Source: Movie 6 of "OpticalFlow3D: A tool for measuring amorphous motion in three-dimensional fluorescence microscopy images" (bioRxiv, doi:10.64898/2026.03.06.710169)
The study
The authors present software that computes optical flow, a motion vector at every voxel of a 3D time-lapse based on intensity changes in space and time, and try it on several biological samples.

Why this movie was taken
To compare a migrating cell with a neighbouring dividing cell (shown in another movie). MDCK-II cells were transfected with Halo-LifeAct (actin, labelled with JF646 dye) and mApple-H2B (chromatin) and imaged live on a modified lattice light-sheet microscope; no drug or perturbation is described. Three 3D views of the same cropped region: left, fluorescence (LifeAct white, H2B blue); middle, flow magnitude, 0 (dark blue) to 1.25 (yellow) µm/min; right, ϑ, flow direction in the xy-plane, -180 to 180 degrees, colour-coded (no colour key in the frames). Flow is calculated from the actin channel; low-reliability voxels are masked out. One volume per minute, played at 6 frames per second; printed clock HH:MM, 00:03 to 01:14. Axis grid spacing 5 µm.

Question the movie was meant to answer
Where, how strongly and in which directions does the actin signal move in this cell, and does this change over time?

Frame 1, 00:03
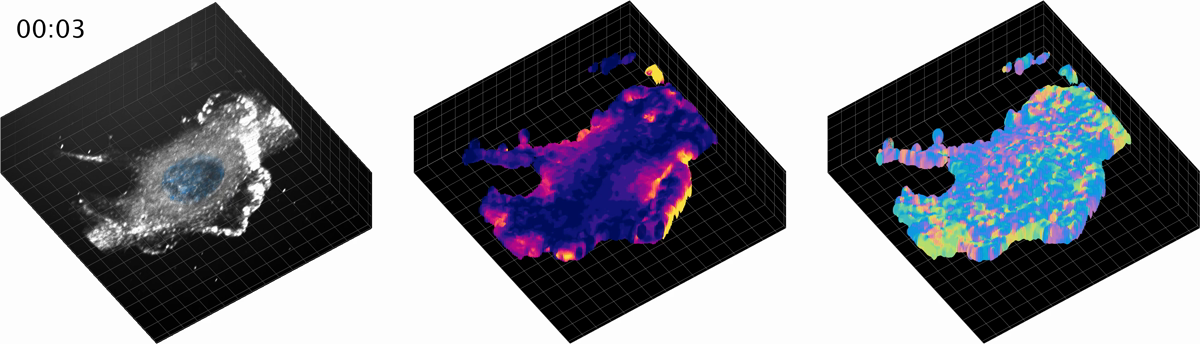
This is a single MDCK-II epithelial cell, a kidney line that builds sheets but can crawl when it has free edges. In migrating cells generally, Arp2/3-branched actin polymerises against the front membrane to push out lamellipodia and ruffles, actin flows rearward, and myosin II contraction helps pull in the back. LifeAct reports filamentous actin and H2B the chromatin. The experiment asks where the actin signal moves, how fast and whether its directions agree; because flow is computed from intensity changes, filament transport, membrane movement and local assembly or disassembly all contribute.

The cell is already spread and polarised. Its oval, uncondensed nucleus indicates interphase, unlike the dividing neighbour. LifeAct is concentrated in a broad, folded margin on one side, probably the ruffling front, while the opposite side narrows into thin, actin-containing extensions that resemble retraction fibres or a tail. Actin moves fastest in patches along the ruffled margin, reaching the top of the scale (about 1.25 µm/min), with smaller hotspots at other edges and little motion around the nucleus. Directions vary finely from spot to spot over the slow body, yet around the nucleus most share one dominant direction, close to that of the fast rim. The body may therefore already be moving together toward the ruffled side, although one frame cannot establish travel.

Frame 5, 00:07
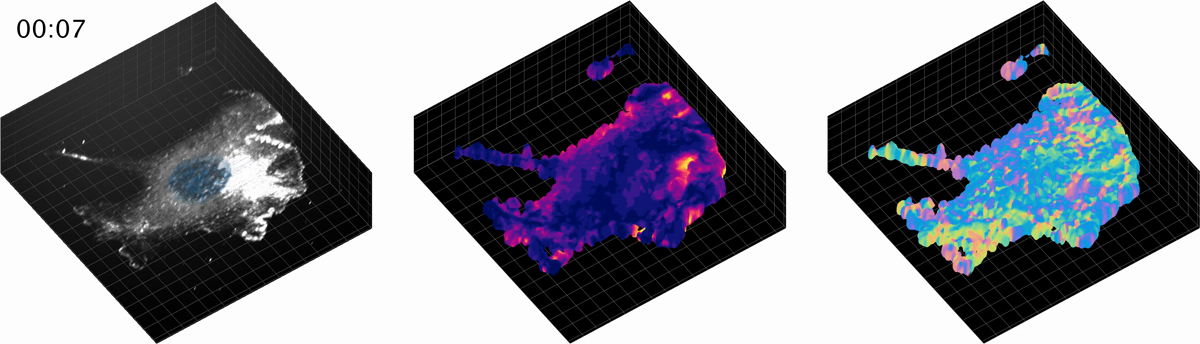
The cell extends its ruffled side, supporting that side as the front: the lobe beside the nucleus advances by roughly 10 µm in 4 min and fills the notch separating it from the neighbouring lobe. Arp2/3-driven assembly against the membrane probably powers this advance.

LifeAct also builds into a bright, fan-shaped mass between nucleus and margin by 00:05 to 00:07. This could be ruffles folding back over the cell, network compaction or new assembly; LifeAct intensity alone cannot separate them. The fastest motion follows the advancing rim until about 00:05. The patch behind the rim, already warm at 00:03, becomes the faster of the two by 00:07 as the rim's fast zone shrinks. Its directions differ somewhat from those of the rim but match those around the nucleus, which moves toward this front. The inner actin signal therefore seems carried forward with the body, and this surface view shows no clear rearward flow.

The nucleus advances about 2 µm. At the rear, LifeAct dims, while one slow, thin fibre persists, probably still adherent. Protrusion is outpacing translocation, but the cell body is already travelling.

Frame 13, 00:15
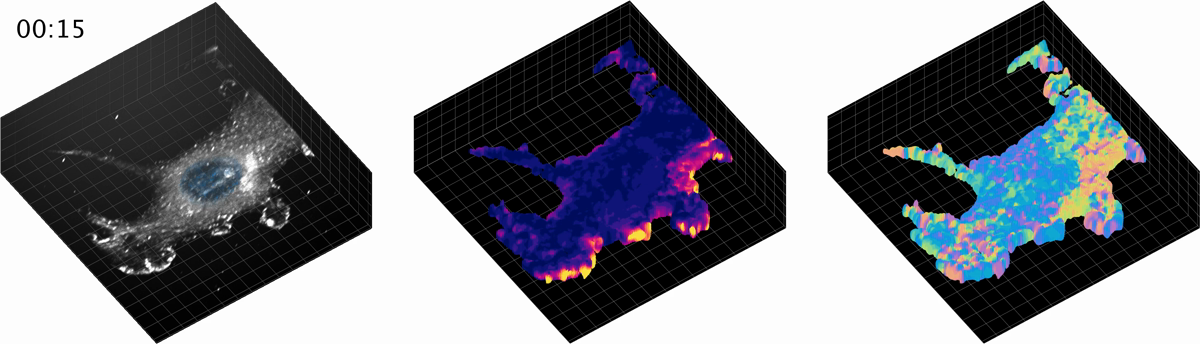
The cell loses its dominant lobe and starts protruding elsewhere, yet its body keeps moving. The LifeAct-rich fan stays bright until about 00:12 while compacting toward the nucleus, then largely fades by 00:14, leaving small bright foci beside the nucleus and a concave notch where the lobe had been. As it collapses, a patch of shared flow direction, first clear around 00:09, spreads across this region, with fast motion at its edge. Its directions are nearly opposite to those of the earlier advancing rim, so this coherence probably reports retraction, perhaps myosin II contraction plus cofilin-driven disassembly; fading actin could itself contribute to the computed flow.

From 00:14, the flank pushes out rounded, actin-rimmed lobes, including one near the presumed rear, and their edges carry the fastest motion. Renewed Arp2/3 assembly is likely, possibly using actin and regulators freed by the collapse.

The nucleus still advances about 3 µm on its earlier course, at roughly 0.4 µm/min, and the directions around it stay shared, while the thin rear fibre remains. Losing this lobe therefore does not stop travel. The broad sheet beyond the notch runs out of the imaged volume and could still supply traction, though that is a guess.

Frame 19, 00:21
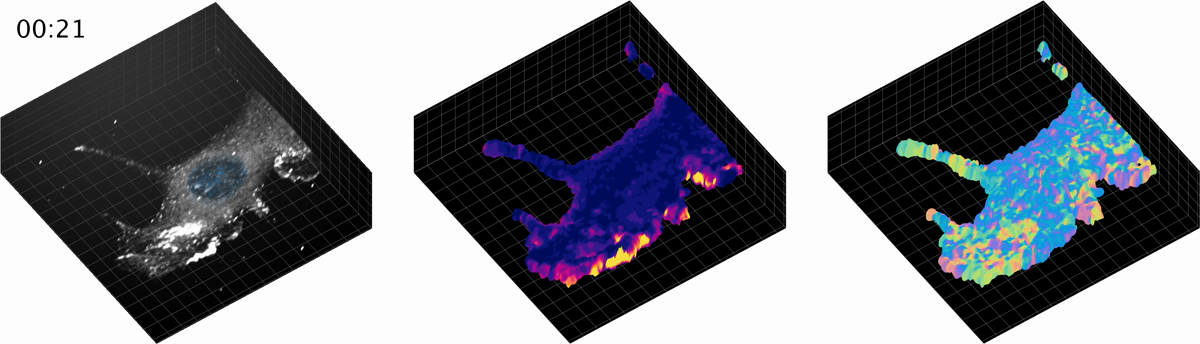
The cell consolidates its new protrusive side. The separate lobes on the flank fuse into one broad lamella, with the fastest motion first in the closing cleft (00:17 to 00:18), then along the shared outer margin by 00:21. LifeAct brightens strongly there from 00:19, probably through Arp2/3-driven assembly plus ruffles folding upward.

Meanwhile the rounded lobe nearer the former front loses its actin rim and shrinks to a stub, taking on directions like those of the earlier collapse. That retraction patch itself dwindles and is mostly gone by 00:20, so the collapse has run its course. Similar angles now appear in patches behind the new lamella's rim, hinting at inward movement of ruffles or network beneath an advancing edge. A smaller actin-rimmed lobe also grows beyond the notch.

The nucleus continues for about 2 µm, somewhat more slowly at 0.3 µm/min, and directions around it remain shared. The thin fibre persists. Protrusions seem to compete, perhaps for Rac activity or actin, while the body crawls steadily on, so travel does not depend on any one lobe.

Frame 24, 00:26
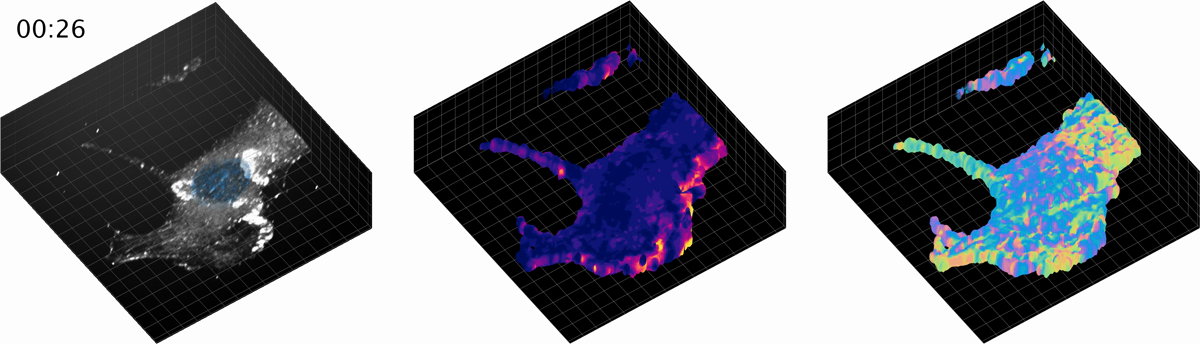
The cell shifts its protrusive activity along the flank instead of simply pushing the new lamella outward. Between 00:21 and 00:23, the lamella spreads into the notch and engulfs the stub; fast motion and bright LifeAct ruffles follow it toward the nucleus's flank. The far end left behind dims and narrows, keeping faint LifeAct streaks, perhaps tensioned bundles. A likely mechanism is Arp2/3 activity moving sideways as Rac signalling and adhesion are redistributed.

The small lobe beyond the notch, growing earlier, now shrinks from about 00:24. A patch with shared direction spreads across that end, resembling the earlier collapse and again probably reporting inward movement. At 00:25, bright LifeAct accumulations appear abruptly on both sides of the nucleus. The one nearer the shrinking lobe may be folded-back ruffles; the opposite one, with little fast flow, fits local assembly better.

The nucleus moves about 1.6 µm, and its path bends toward the protruding flank. The shared directions around it turn the same way, so the lamella may now be pulling the body. A separate actin-rich edge also brightens nearby, probably a neighbouring cell's.

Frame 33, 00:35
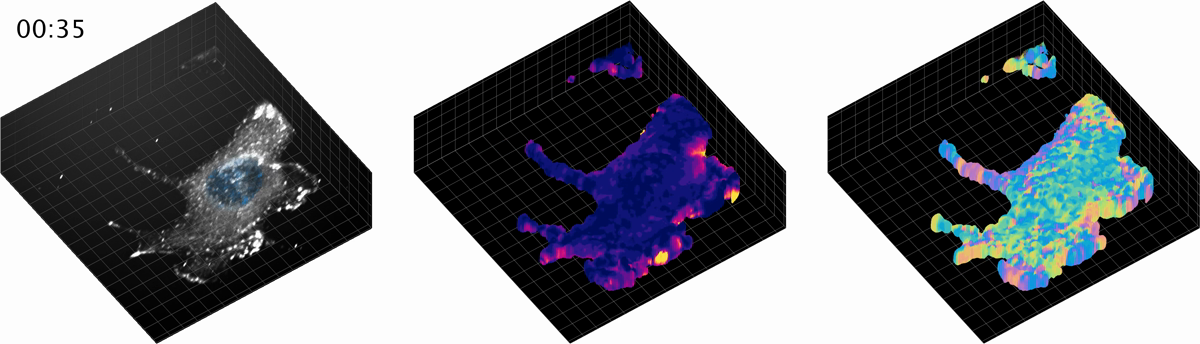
The cell reorganises its actin, breaks its single broad lamella into competing protrusions and begins to turn. The LifeAct accumulation beside the nucleus becomes a curved, ring-like band over and around it by 00:28 to 00:29. Its outer arc then sweeps minute by minute into the narrowing end beyond the notch and caps that tip by 00:34 to 00:35, covering roughly 14 µm at nearly 2 µm/min. This progression fits a dorsal ruffle or actin wave, in which assembly ahead and disassembly behind may move the band without carrying filaments.

The lamella first bulges outward, with fastest motion on its leading rim around 00:31. By 00:35 a cleft separates two actin-rimmed lobes, whose edges now carry the hotspots. A shared-direction patch lines the cleft, fitting local retraction, while the similar patch at the narrowing end dwindles.

The thin fibre shortens and its directions change, suggesting it is partly releasing or being reeled in. The nucleus moves about 4 µm, and its heading swings from the flank toward the narrowing end. Directions around it stay shared but rotate with it, and agreement widens over the body. Myosin II pulling against new adhesions could explain this turn.

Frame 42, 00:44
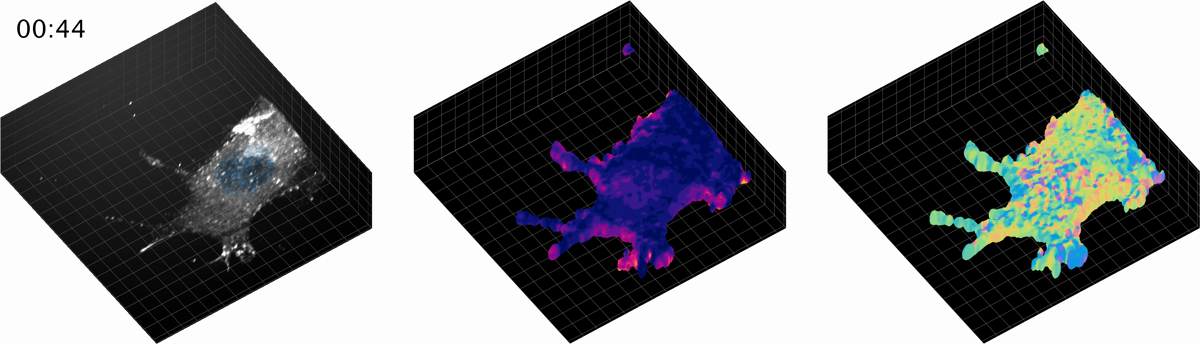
The cell resolves its competition between protrusions, turns and speeds up. The two flank lobes collapse from 00:35 to 00:38, with fast motion on their shrinking edges, leaving a stalk with LifeAct-rich foci, probably adhesions. Meanwhile the lobe on the other side of the cleft merges with the narrowing end beyond the notch, making it one broad lamella.

A second LifeAct ruffle arcs around the nucleus at 00:36 to 00:39, then sweeps on as a continuous band into this lamella by 00:43, at roughly 2 µm/min. It repeats the earlier band's path, again fitting a travelling ruffle or wave more than unrelated assembly.

The nucleus advances about 6 µm toward that end, at 0.6 µm/min, faster than before. The common direction of the body flow rotates with its heading, showing that this slow flow reports whole-body movement. Agreement over the body peaks near 00:41 to 00:43, when flow also rises slightly. The thin fibre shortens. Myosin II contraction of the trailing side, pulling against adhesions under the new front, is the likely driver. The cropped volume cuts off part of the new front, so its edge speed cannot be judged.

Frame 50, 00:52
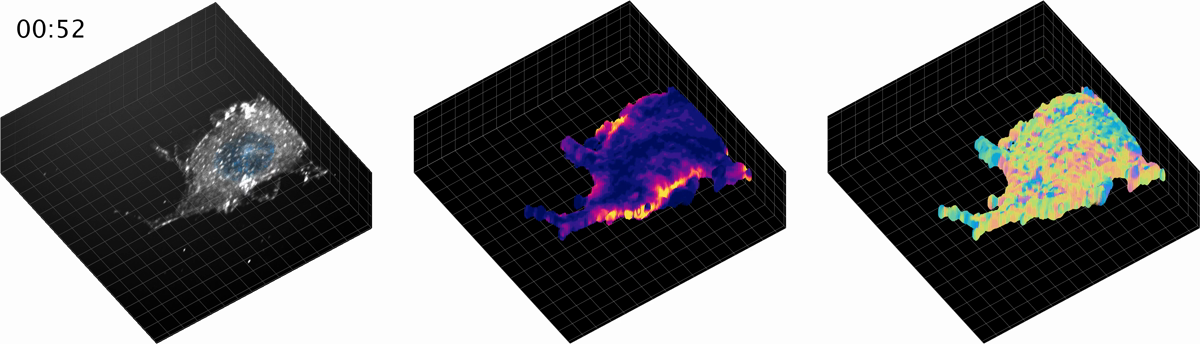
The cell gives up its trailing stalk and hauls in its rear. The stalk narrows from about 00:45, withdraws rapidly from 00:48 and merges into a nearly straight trailing edge by 00:52. Its faint outer tips fade, but LifeAct-rich foci stay visible and travel inward with the shrinking stalk until they join this edge. This fits adhesions sliding or releasing under myosin II-driven pull, although no adhesion or myosin marker tests it. The fastest motion spreads along the whole edge at the top of the scale, with largely shared directions, so here strong flow reports retraction, not protrusion.

On the opposite flank, a bright LifeAct band forms beside the nucleus by 00:46 to 00:47, and a rounded lobe bulges out with its own bright crescent by 00:48 to 00:49, probably an Arp2/3-driven ruffle. The crescent then breaks into dispersed foci as the margin smooths toward the front.

The nucleus travels another 5 to 6 µm at 0.7 µm/min while its heading continues to turn away from the retracting edge. Body directions agree best around 00:50 and turn with it. The thin extensions beside the new lobe and at the tail still hold, so detachment is incomplete.

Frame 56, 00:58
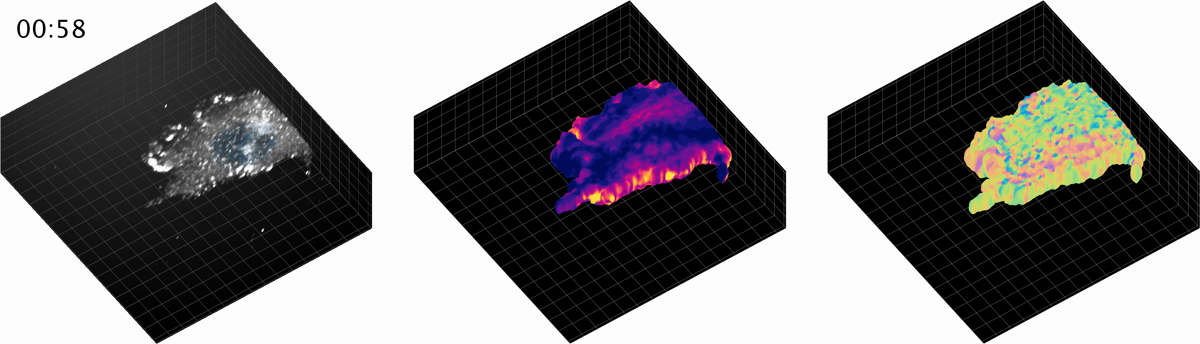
The cell keeps hauling in its trailing edge while building a new protrusion on the opposite flank. The trailing edge moves inward by a few micrometres, with near-maximal flow along most of it and largely shared directions. The tail shortens to a stub by about 00:56, and the extension at the other rear corner also shrinks, so the remaining anchors are yielding, consistent with myosin II contraction and adhesion release.

Between 00:53 and 00:56, a rounded lobe fills in around the thin flank extension, with a hotspot on its growing rim. Bright LifeAct patches appear first behind this flank, then cap the lobe by 00:56 to 00:58. Arp2/3-driven assembly is likely, possibly along a pre-existing adhesion; rim speed falls by 00:58 as the lobe slows.

The nucleus moves nearly 5 µm away from the trailing edge, at about 0.8 µm/min, its fastest so far. Moderate flow bands the cell body on both sides of the nucleus, each band internally coherent but pointing somewhat differently. Rear retraction thus accompanies faster body movement, while front and rear of the body are not yet fully aligned. The new lobe points sideways, but the nuclear path barely bends toward it.

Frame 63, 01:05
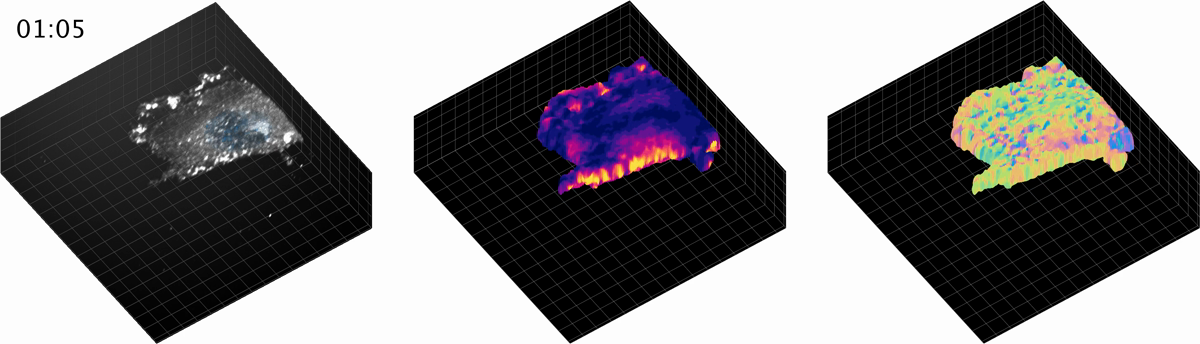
The cell now advances more as a unit: its front extends while its rear and nucleus follow. The trailing edge moves in by several micrometres with near-maximal flow and shared directions. By 01:05 this fast zone reaches deeper toward the nucleus, which itself travels about 6 µm, fastest at nearly 0.9 µm/min around 00:59 to 01:00. The flow bands ahead of and behind the nucleus, previously pointing differently, share nearly the same direction by 01:02 to 01:05. Myosin II contraction behind the nucleus, with adhesion turnover, would explain this, though neither is labelled. The tail corner lags as a short point, probably still attached.

The side lobe first falters. Its LifeAct cap breaks up from 00:59, and its directions switch as its rim speeds up around 01:00, fitting a brief retraction. It then re-expands, and LifeAct-rich ruffles line the front by 01:03. The notch between lobe and front fills by 01:05, creating one broader leading margin. Steering thus appears to favour the side opposite the retracting edge.

At the other rear corner, bright LifeAct and a distinct direction patch appear by 01:04 to 01:05; this could be a local ruffle or contact with a neighbour.

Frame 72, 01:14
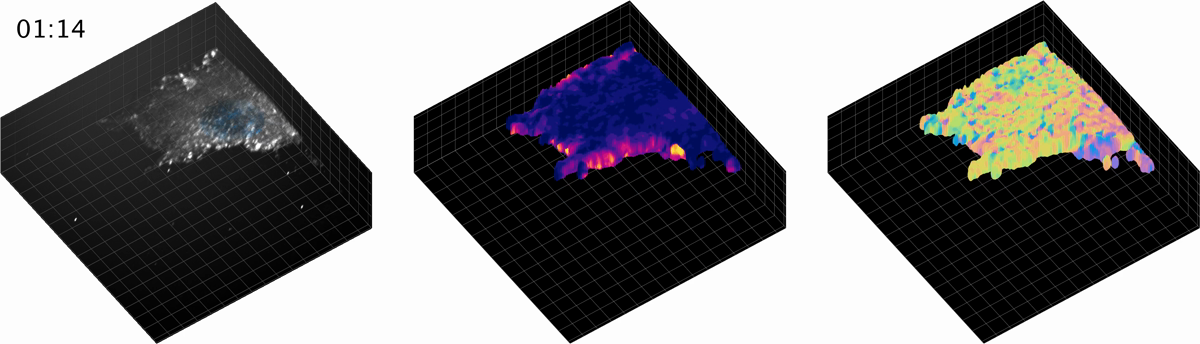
The cell loses speed as its front and side reorganise, but its slow actin motion becomes more aligned. The trailing edge still moves in by a few micrometres, though its near-maximal flow weakens to scattered hotspots by 01:09 to 01:11 and only partly recovers by 01:14. The edge becomes concave between lagging points, as expected if myosin II pulls against remaining adhesions. The nucleus moves about 3 µm more, slowing to roughly 0.3 µm/min, while directions over the body become more shared: speed and coherence can change independently.

The broad margin of 01:05 does not last. A cleft reopens between side lobe and front by 01:08 to 01:09, then the lobe's front-facing edge collapses, its LifeAct dims and a patch of different direction appears. A thin process extends beyond the lobe's former margin from about 01:11, so new protrusion accompanies this retraction.

At the other rear corner, bright LifeAct fades after 01:08, leaving thin extensions that move fast again around 01:10; this favours a transient ruffle, though contact remains possible. By 01:14, LifeAct brightens along the neighbouring rear edge and a coherent patch there points roughly opposite to the retracting edge, perhaps a new ruffle or local relaxation. Overall, the fastest flow tracks changing edges, while body direction better reports translocation.

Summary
A migrating cell must coordinate protrusion, adhesion and rear contraction. This interphase MDCK-II cell travels throughout, but its front changes repeatedly. In the first half-hour its LifeAct-rich ruffled lobe advanced until about 00:07 and collapsed by 00:14. New lobes on the flank fused into a broad lamella by 00:21 and split again by 00:35. Meanwhile the nucleus kept moving, about 12 µm at 0.3 to 0.5 µm/min. Arp2/3-driven assembly probably powered the protrusions.

From about 00:28 the nucleus began to turn, by roughly 120 degrees by the end. The flank lobes collapsed from 00:35 to 00:38, and LifeAct bands swept into the opposite end. The formerly protruding flank became the rear, and its stalk was hauled in by 00:52. As rear retraction strengthened, the nucleus accelerated to 0.8 to 0.9 µm/min near 01:00, then slowed to about 0.3 by 01:14. It moved about 24 µm after 00:35, some 1.3 nuclear lengths. Myosin II contraction and adhesion release fit this sequence, but neither was labelled. Some debris drifts by up to about 0.2 µm/min late on, so late speeds could be slightly overestimated.

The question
The movie largely answers this. Actin signal moves fastest at changing edges, near or at the 1.25 µm/min display limit, and mostly slowly over the body. The fast sites change: ruffled margin (00:03), flank lamella (00:21), separate lobes (00:35), then the retracting rear (00:52 to 01:05), with only scattered hotspots by 01:14. Around the nucleus, directions already agree at 00:03. Their common angle rotates with the nucleus's own heading through the turn, so slow body flow reports whole-cell travel. Over the wider body, agreement is weaker early, varies in the middle and is strong at 01:14. Without an angle key, absolute angles cannot be read, although nuclear movement gives a relative guide. The display limit hides peak speeds, the crop cuts off part of the front, and flow cannot separate filament transport from assembly, disassembly or membrane movement.

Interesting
1. The flank protruding at 00:21 to 00:35 becomes the trailing edge by 00:52. Local Rac activity may give way to RhoA and myosin II; in fibrosarcoma cells, high RhoA-GTP precedes retractions and Rac1-GTP rises before protrusions (PMC8942371). The reversal is clear, the mechanism a guess. Rac and RhoA biosensors or optogenetic Rac activation could test it.

2. LifeAct bands sweep over the nucleus toward the future front twice (about 00:27 to 00:35 and 00:36 to 00:43), at roughly 2 µm/min, and the turn begins during the first. Circular dorsal ruffles precede lamellipodia and have been linked to steering in other cells (PMC5902610). The travel is clear, but one cell cannot show that the bands cause the turn. Tracking sparse actin speckles would separate transport from new assembly, and local Arp2/3 inhibition would test whether the bands matter.

3. LifeAct foci stay visible and move inward with the stalk as it withdraws (00:48 to 00:52), suggesting sliding or carried structures rather than fixed anchors that dissolve first. Whether they are adhesions is unknown. Imaging paxillin and myosin II, with laser cutting of the stalk, would test whether it was under tension.

